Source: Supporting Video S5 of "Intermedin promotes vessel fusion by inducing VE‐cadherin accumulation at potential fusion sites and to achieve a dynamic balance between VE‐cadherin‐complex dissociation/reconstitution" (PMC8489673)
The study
The authors examine how the peptide IMD affects VE-cadherin (VEC), an endothelial adhesion protein, and the roles of the small GTPases Rab4 and Rab11 in handling VEC inside cells. They use living human umbilical vein endothelial cells (HUVECs) carrying lentiviral fluorescent constructs.

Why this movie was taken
It belongs to a set comparing wild-type Rabs with mutants locked in the GTP-bound (active) or GDP-bound (inactive) state. The text cites Videos 5 and 6 together for active Rab4 and active Rab11; by order this one is most likely active Rab4 (Q67L), but the file caption does not say so. Whether IMD was added is not stated. Red is mCherry-VEC; green is the eGFP-tagged Rab; overlap looks yellow or orange. Single panel, inverted confocal microscope, one image every 15 s; recordings lasted 30-60 min, though this clip may be shorter. White arrows labelled "start at 0'0''" mark two spots chosen by the authors. No scale bar is visible in the frames supplied.

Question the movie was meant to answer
How do VEC-containing vesicles behave over time in cells expressing this Rab mutant?

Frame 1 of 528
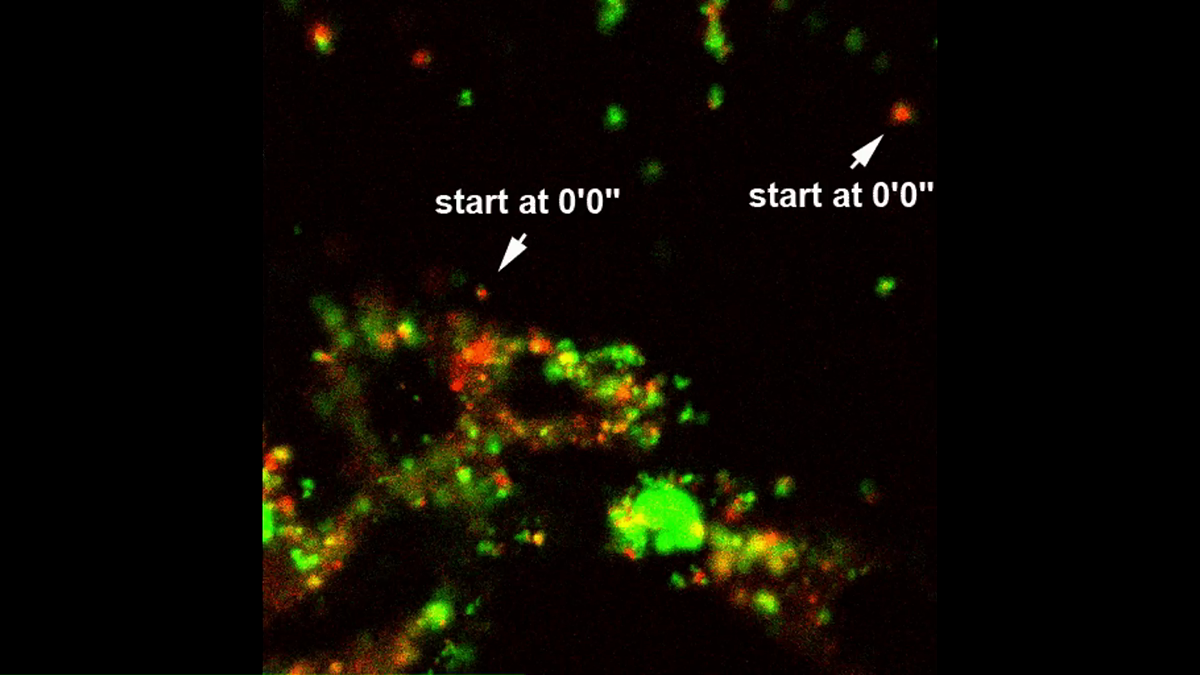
These endothelial cells hold much of their visible VE-cadherin (VEC) inside, on endosomes, rather than in a continuous junctional line. VEC normally clips neighbouring endothelial cells together, and cells adjust that adhesion by internalising it, then recycling or degrading it. In other cells, Rab4 supports fast return from early endosomes and Rab11 a slower route through recycling endosomes. The Rab here is probably Rab4 Q67L, which cannot readily hydrolyse GTP and so should stay on membranes, engaging effectors. The experiment asks where VEC carriers go when that switch is held on.

At the start, Rab and VEC share many puncta crowded around dark, vesicle-poor areas, which could be nuclei or large vacuoles. Overlap is incomplete: some carriers hold mostly one protein, and in others the two sit side by side, suggesting separate domains of one endosome or touching vesicles, though movement between channel scans could also offset them. One very bright Rab mass bears VEC-positive patches at its edge; it may be clustered or enlarged endosomes, or an overexpression aggregate. Scattered carriers lie away from the clusters. Both arrowed spots are VEC-rich with little Rab, one beside the main cluster and one far from it. A single frame cannot show their direction or fate.

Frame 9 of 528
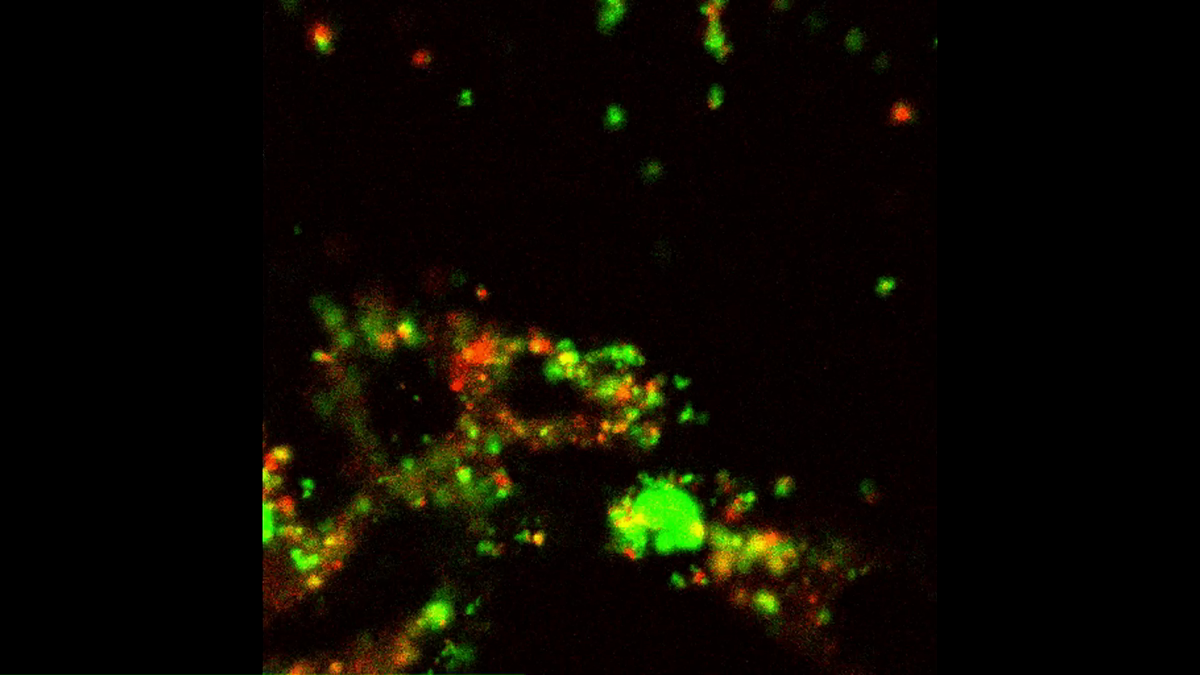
The VEC carriers and Rab-positive endosomes show no resolvable movement, fusion or splitting here. Both marked VEC-rich carriers, the one beside the main cluster and the isolated one, keep their positions and their mostly VEC content, and the large Rab mass keeps the VEC patches at its edge. Only the authors' arrows have gone.

This stillness should not be read as arrested trafficking. At 15 s per image, 528 separate images would span about 132 min, well beyond the stated 30-60 min, so the clip probably repeats each image over several frames, and these frames may show a single moment. Even the fine detail inside the clusters is unchanged, which fits that reading. Whether the active Rab leaves these carriers mobile, tethered or stalled therefore remains open, and the two marked carriers are the ones to follow.

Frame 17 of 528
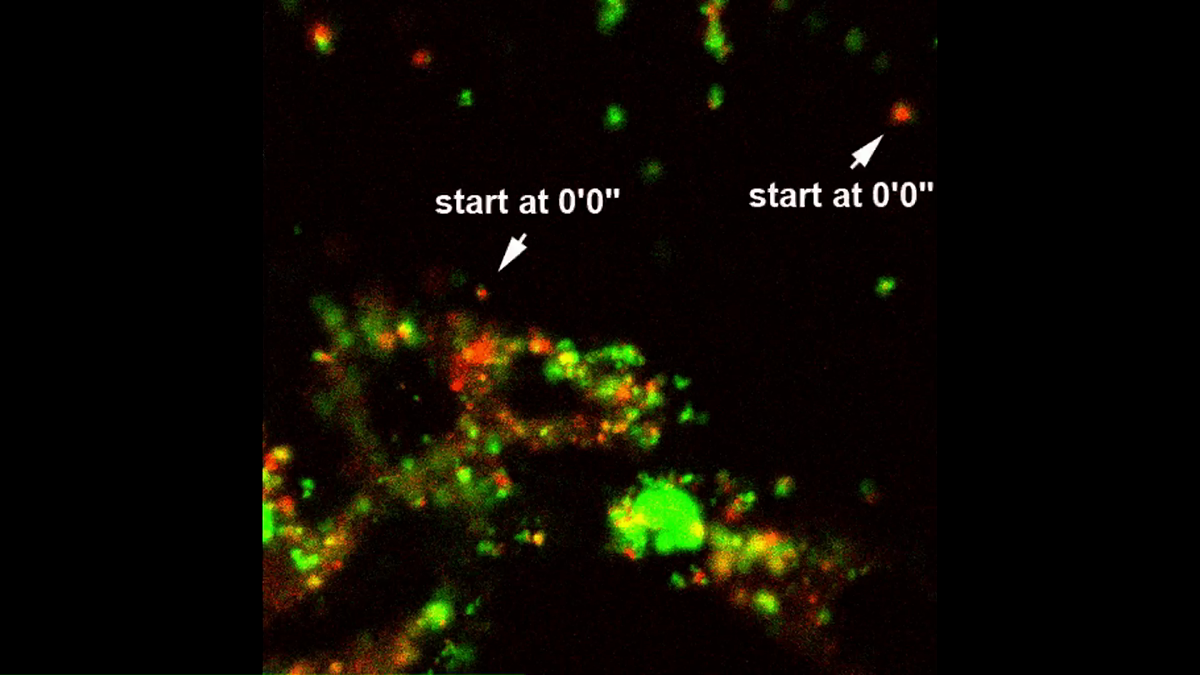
The VEC carriers and Rab endosomes have not visibly changed: both marked carriers, the small one just outside the main cluster and the isolated one, keep the same position, size and VEC-rich content. Even the faint, grainy signal within the clusters repeats. In a live cell, new scans would normally differ at least slightly through vesicle jitter and detector noise, so this exact match, together with the return of the "0'0''" labels, strengthens the earlier view that the opening image is being held while the arrows flash on and off.

Little or no biological time has therefore probably passed, and nothing can yet be said about whether the active Rab keeps VEC carriers moving, tethers them or stalls them. This is still the starting state, with some VEC on Rab-positive membranes and some on carriers bearing little Rab.

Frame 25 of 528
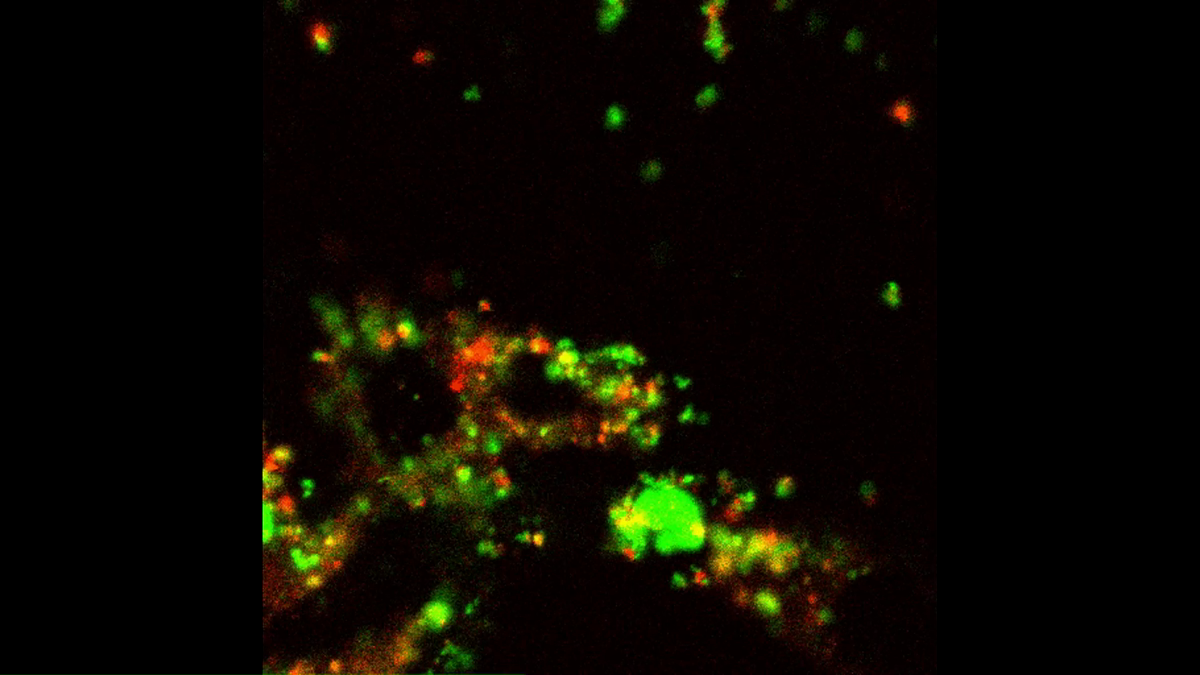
The endosomes are now moving individually, so the active Rab has not frozen the system. The marked VEC carrier beside the main cluster has shifted by about its own width toward the cluster, still mostly VEC. The isolated marked carrier has barely moved. Some scattered Rab endosomes have shifted in different directions while others stayed put, which rules out simple stage drift. Such short steps could be tethered jitter, diffusion or the start of motor-driven transport; one step cannot separate these.

One mixed carrier far from the clusters has stretched into two lobes, perhaps by tubulating, turning or meeting a neighbour. Another has lost the small VEC patch at its edge as it moved; the patch may have detached, rotated out of view or left the focal plane. The clusters and the large Rab mass hold their arrangement, suggesting crowding or anchoring there. These first changes support the held-image reading, with probably only one or a few 15 s scans elapsed.

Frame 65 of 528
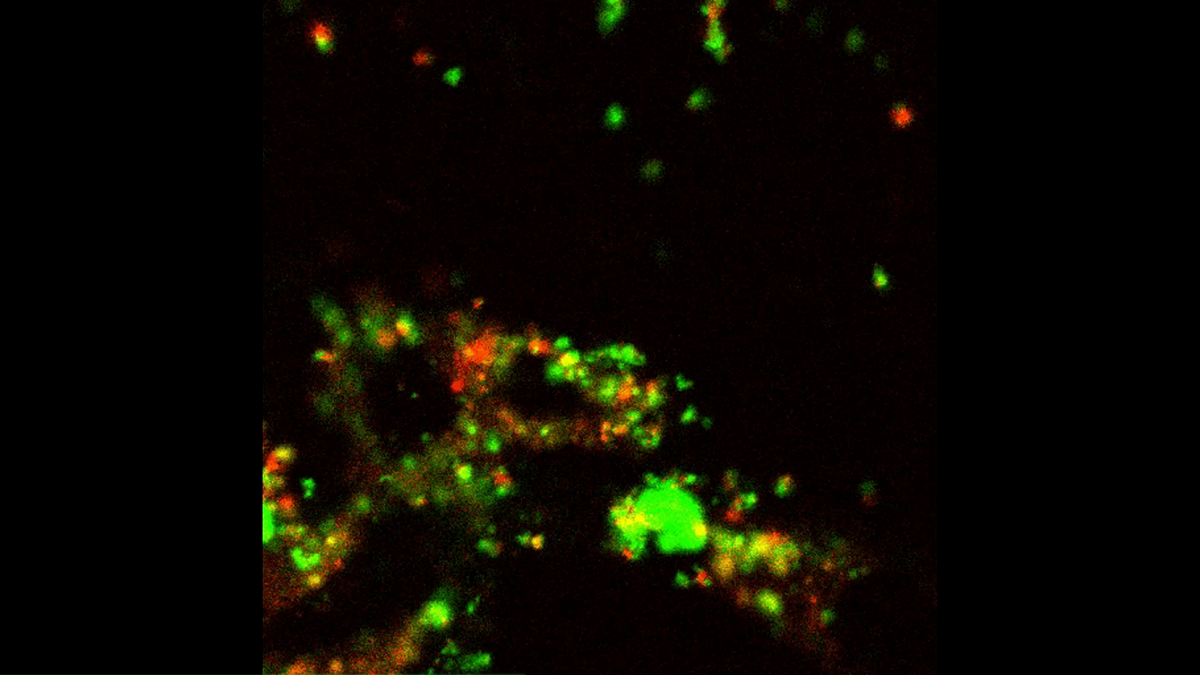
Carriers bearing the active Rab remain mobile, but their travel is short and reversible. One Rab endosome moves toward a nearby VEC-rich carrier, backs off, approaches almost to contact, then retreats. The two have not merged, and neither has visibly gained the other's marker. Such reversals could come from opposing microtubule motors or loosely tethered diffusion.

The mixed carrier far from the clusters stretches, with VEC near one tip, becomes three-lobed, swings round and rounds up again. This favours one flexible endosome, or linked vesicles, over a completed split; VEC may be concentrating in a tubular domain, but no bud is seen leaving.

The marked VEC carrier beside the main cluster fades and reappears close by, probably by leaving focus, so its earlier step toward the cluster was not sustained and its identity is less certain. The isolated marked carrier only jitters. The clusters and large Rab mass hold still, so mobility differs sharply between compartments.

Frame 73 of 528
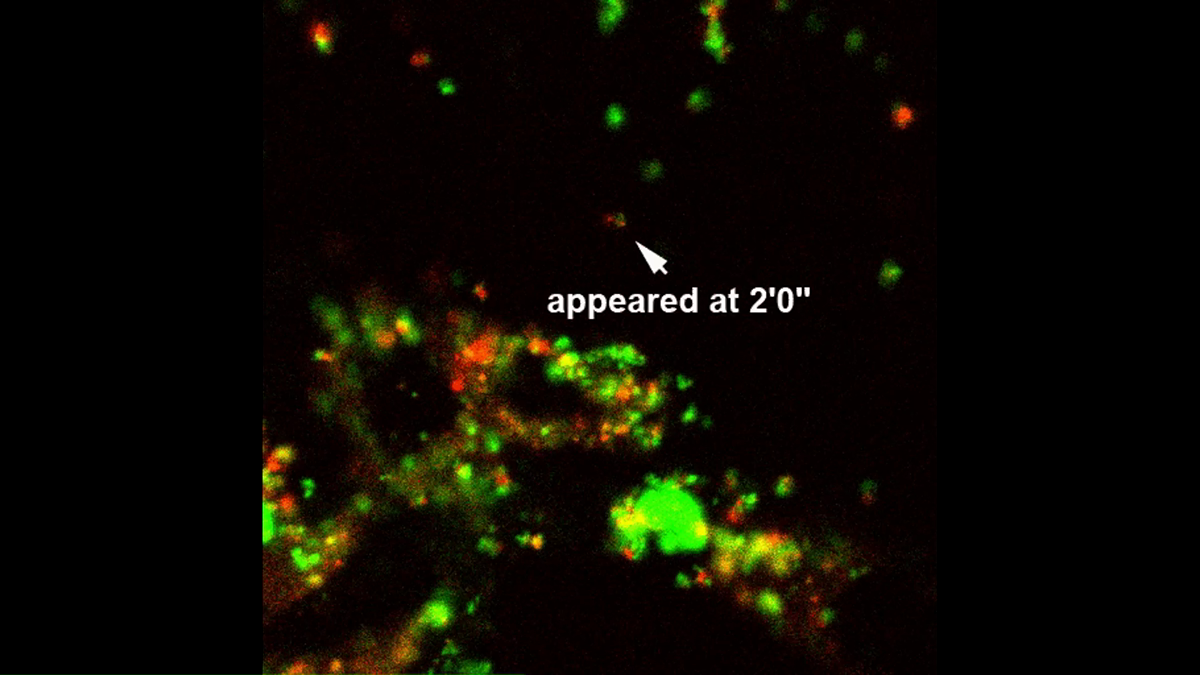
A carrier holding both VEC and the active Rab has entered the imaged plane in the previously empty cytoplasm between the main cluster and the scattered endosomes. It is small and dim, with VEC alone at one end and VEC beside Rab at the other, so it could be a short tubule, two linked vesicles, or one vesicle smeared by moving during the scan. The authors time its appearance at 2'0''. It is the eighth distinct scan, seven 15 s steps after the first, so 1'45'' may be nearer; either way each image is repeated over several frames.

No trail links it to a source, and nothing shows at this spot in the scan before. It may have risen from another depth or been carried quickly by motors along a microtubule between scans; fresh uptake from the surface is also possible. The next positions should help separate these.

The probable marked carrier beside the main cluster steps outward, again reversing its earlier inward shift. The Rab endosome near its VEC-rich neighbour stays separate. The far mixed carrier turns into a rounder, softer spot whose peak Rab signal falls by about a quarter while its total Rab hardly changes, so it is probably slipping out of focus rather than changing shape. The clusters keep their arrangement.

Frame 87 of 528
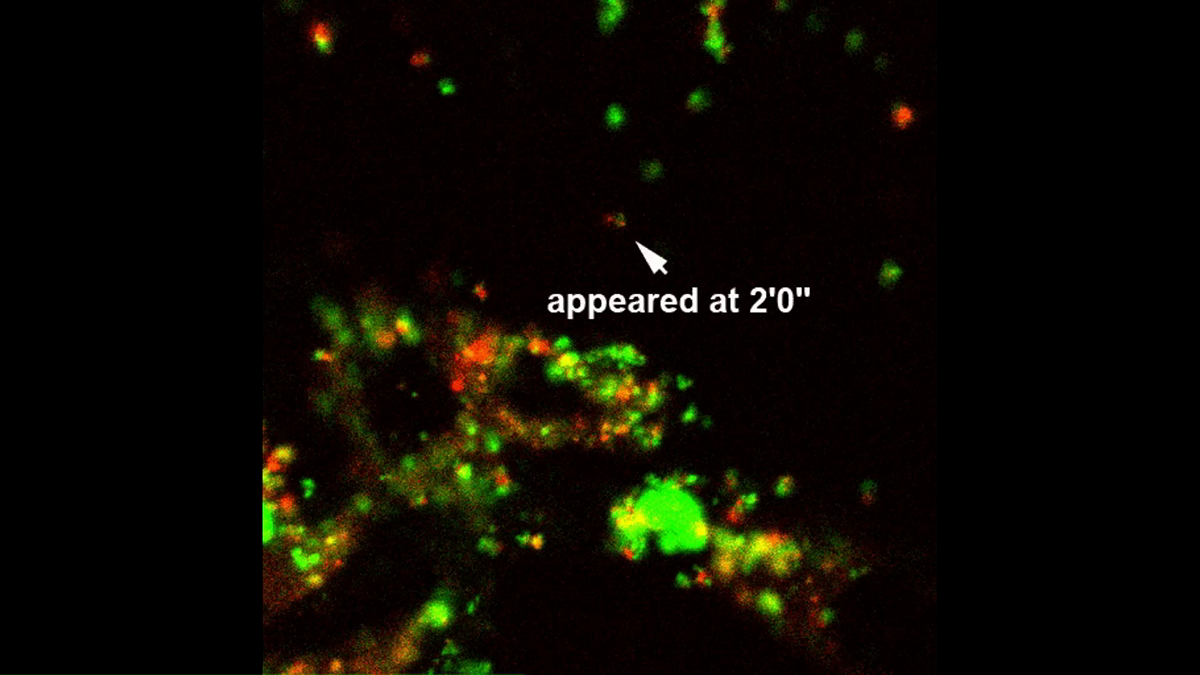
The endosomes have not visibly changed: the newly appeared carrier with VEC and the active Rab holds the same place, shape and two-part marker pattern, and the clusters repeat down to their grainy detail. This is most likely the 2'0'' scan being held while its label flashes off and on, so the stillness does not show that the carrier has docked or stalled. Its origin, and whether it is a tubule, two linked vesicles or one smeared vesicle, remain open.

With the label briefly gone, a very faint haze of Rab signal can be seen a few carrier lengths away, barely above background. The same haze has lain there since the first image, so it is probably a stationary Rab endosome just above or below the imaged plane. This seemingly empty cytoplasm therefore does hold endosomes at other depths, which makes arrival from out of focus plausible for the new carrier. The haze itself did not move or brighten, so it is unlikely to be the carrier's source.

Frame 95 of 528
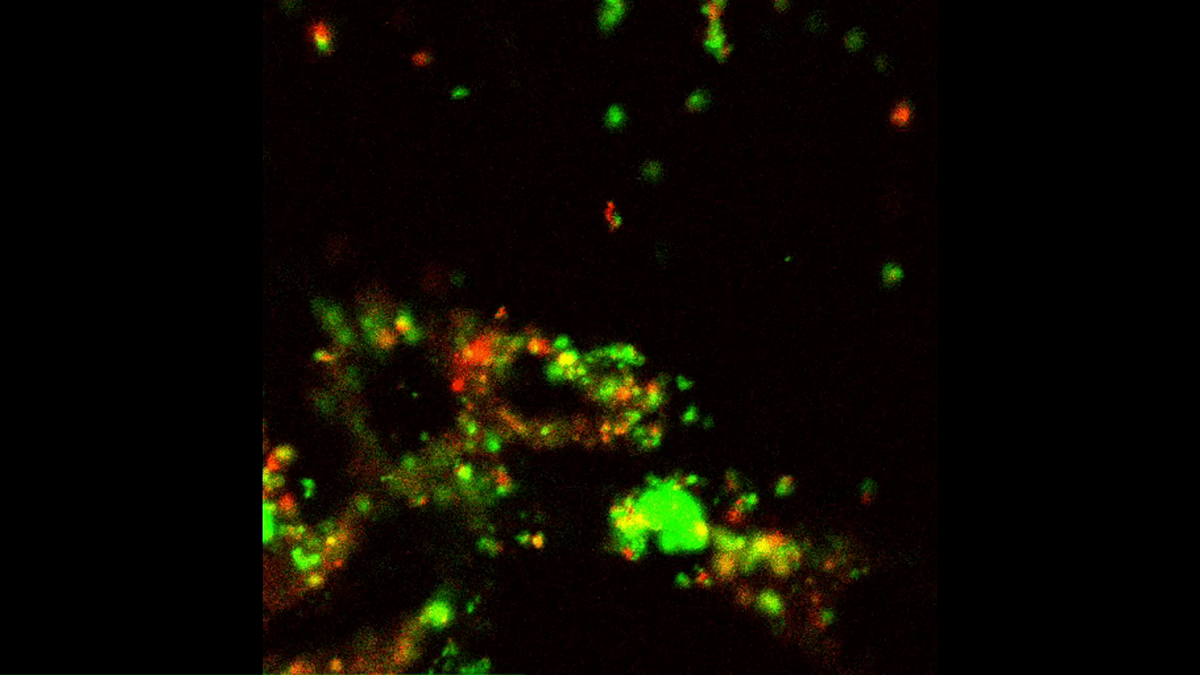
The carrier that appeared at 2'0'' is still present, so it was not merely streaking through. Its VEC-rich part has swung from beside the Rab-bearing part to extend away from the main cluster, while the Rab part hardly moves. Keeping both markers while turning favours a flexible tubule or two linked vesicles over one smeared vesicle. Its brighter VEC suggests it has risen further into focus. The jagged outline suggests wriggling during the line-by-line scan, so its apparent length may be exaggerated. It may be loosely tethered, perhaps to a microtubule, but no directed run or VEC delivery is visible yet.

The faint Rab haze nearby persists in this new scan, supporting an out-of-focus endosome. The probable marked carrier beside the main cluster has stepped back toward the cluster's edge, another reversal without visible fusion. The mobile Rab endosome has elongated and shifted, still separate from its VEC-rich neighbour. The clusters remain anchored.

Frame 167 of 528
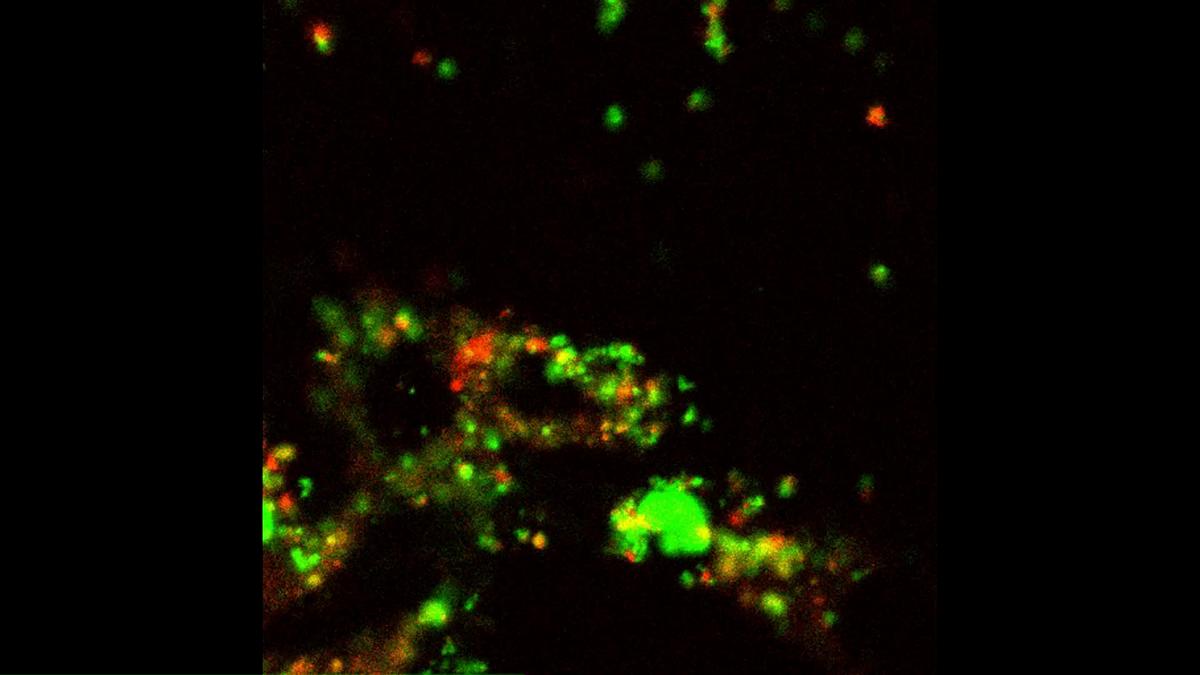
The endosomes divide into clusters that keep their arrangement and a free-moving peripheral set, now with longer displacements. The carrier that appeared at 2'0'' draws in to a compact spot and moves about two of its own widths in 30 s, then blurs away. A faint VEC haze lingers close by in several of the next scans, and out of it a two-part carrier with VEC and Rab sharpens once, then blurs again. This favours one carrier moving in and out of the focal plane over two separate carriers or a fusion with the plasma membrane, and the loose tethering suggested earlier now looks less likely.

The isolated VEC-rich carrier, probably the marked one, stays put at first, then moves inward slightly more than its own width in a zigzag, with one partial reversal. A mixed, Rab-rich carrier near it creeps the same way more smoothly. Other endosomes hold still, excluding stage drift. Intermittent motor pulling or local cytoplasmic movement could explain this.

The mobile Rab endosome first veers away from its VEC-rich neighbour, then swings round to sit close beside it. A gap remains and neither gains the other's marker, so there is no evidence yet of fusion or cargo exchange.

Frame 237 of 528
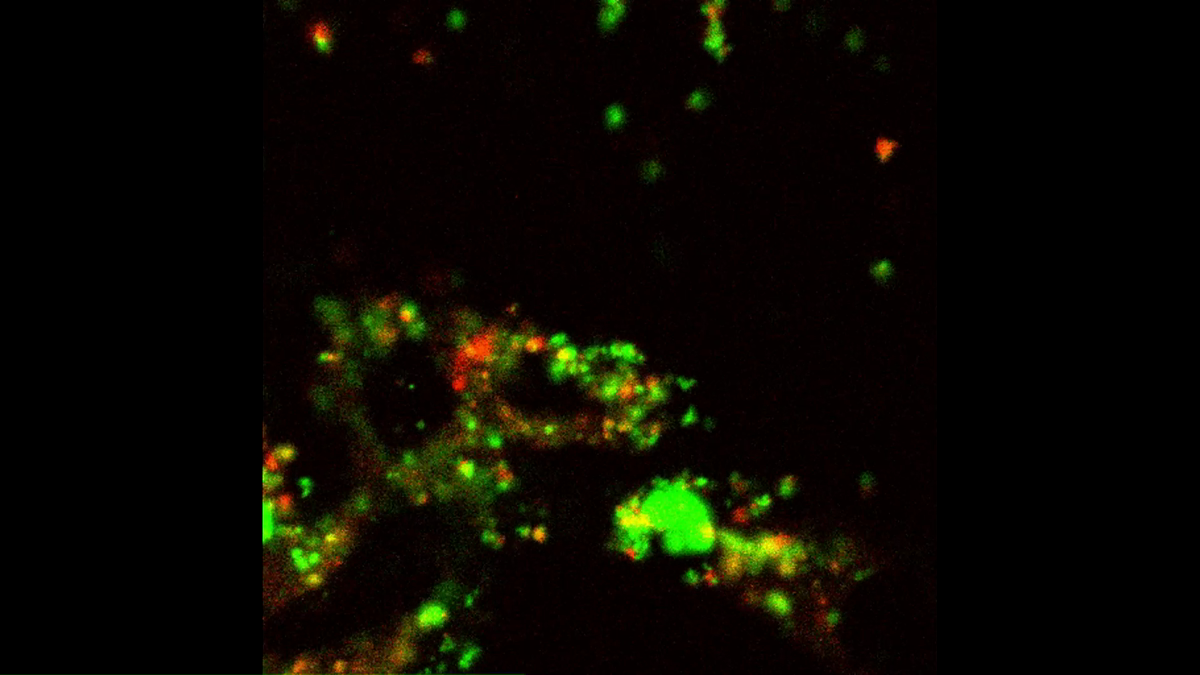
Motile carriers keep shuttling back and forth, with no visible delivery of VEC. The isolated VEC-rich carrier travels about three of its own widths toward the Rab-rich carrier beyond it, fading midway as it probably dips out of focus, then turns back and retraces part of the path. The Rab-rich carrier barely moves, so shared cytoplasmic flow, raised earlier, now looks less likely; intermittent pulling by opposing motors is the better guess.

The mobile Rab endosome almost touches its VEC-rich neighbour, then leaves and ends about three diameters away. The neighbour's small Rab patch is no brighter afterwards, so this was a brief encounter without visible fusion, although small transfers could go undetected.

In the sparse cytoplasm, a small mixed carrier sharpens and blurs at successive positions, with a faint VEC haze in some scans between, probably the 2'0'' carrier still changing depth as it travels. A tiny Rab punctum without detectable VEC appears for a few scans, then vanishes. The main cluster keeps its arrangement, while the large Rab mass has crept along by about a tenth of its width. VEC signal has fallen by about a fifth across the field, in lone stationary endosomes too, while Rab signal is unchanged. Bleaching of mCherry is therefore likelier than emptying of the VEC store.

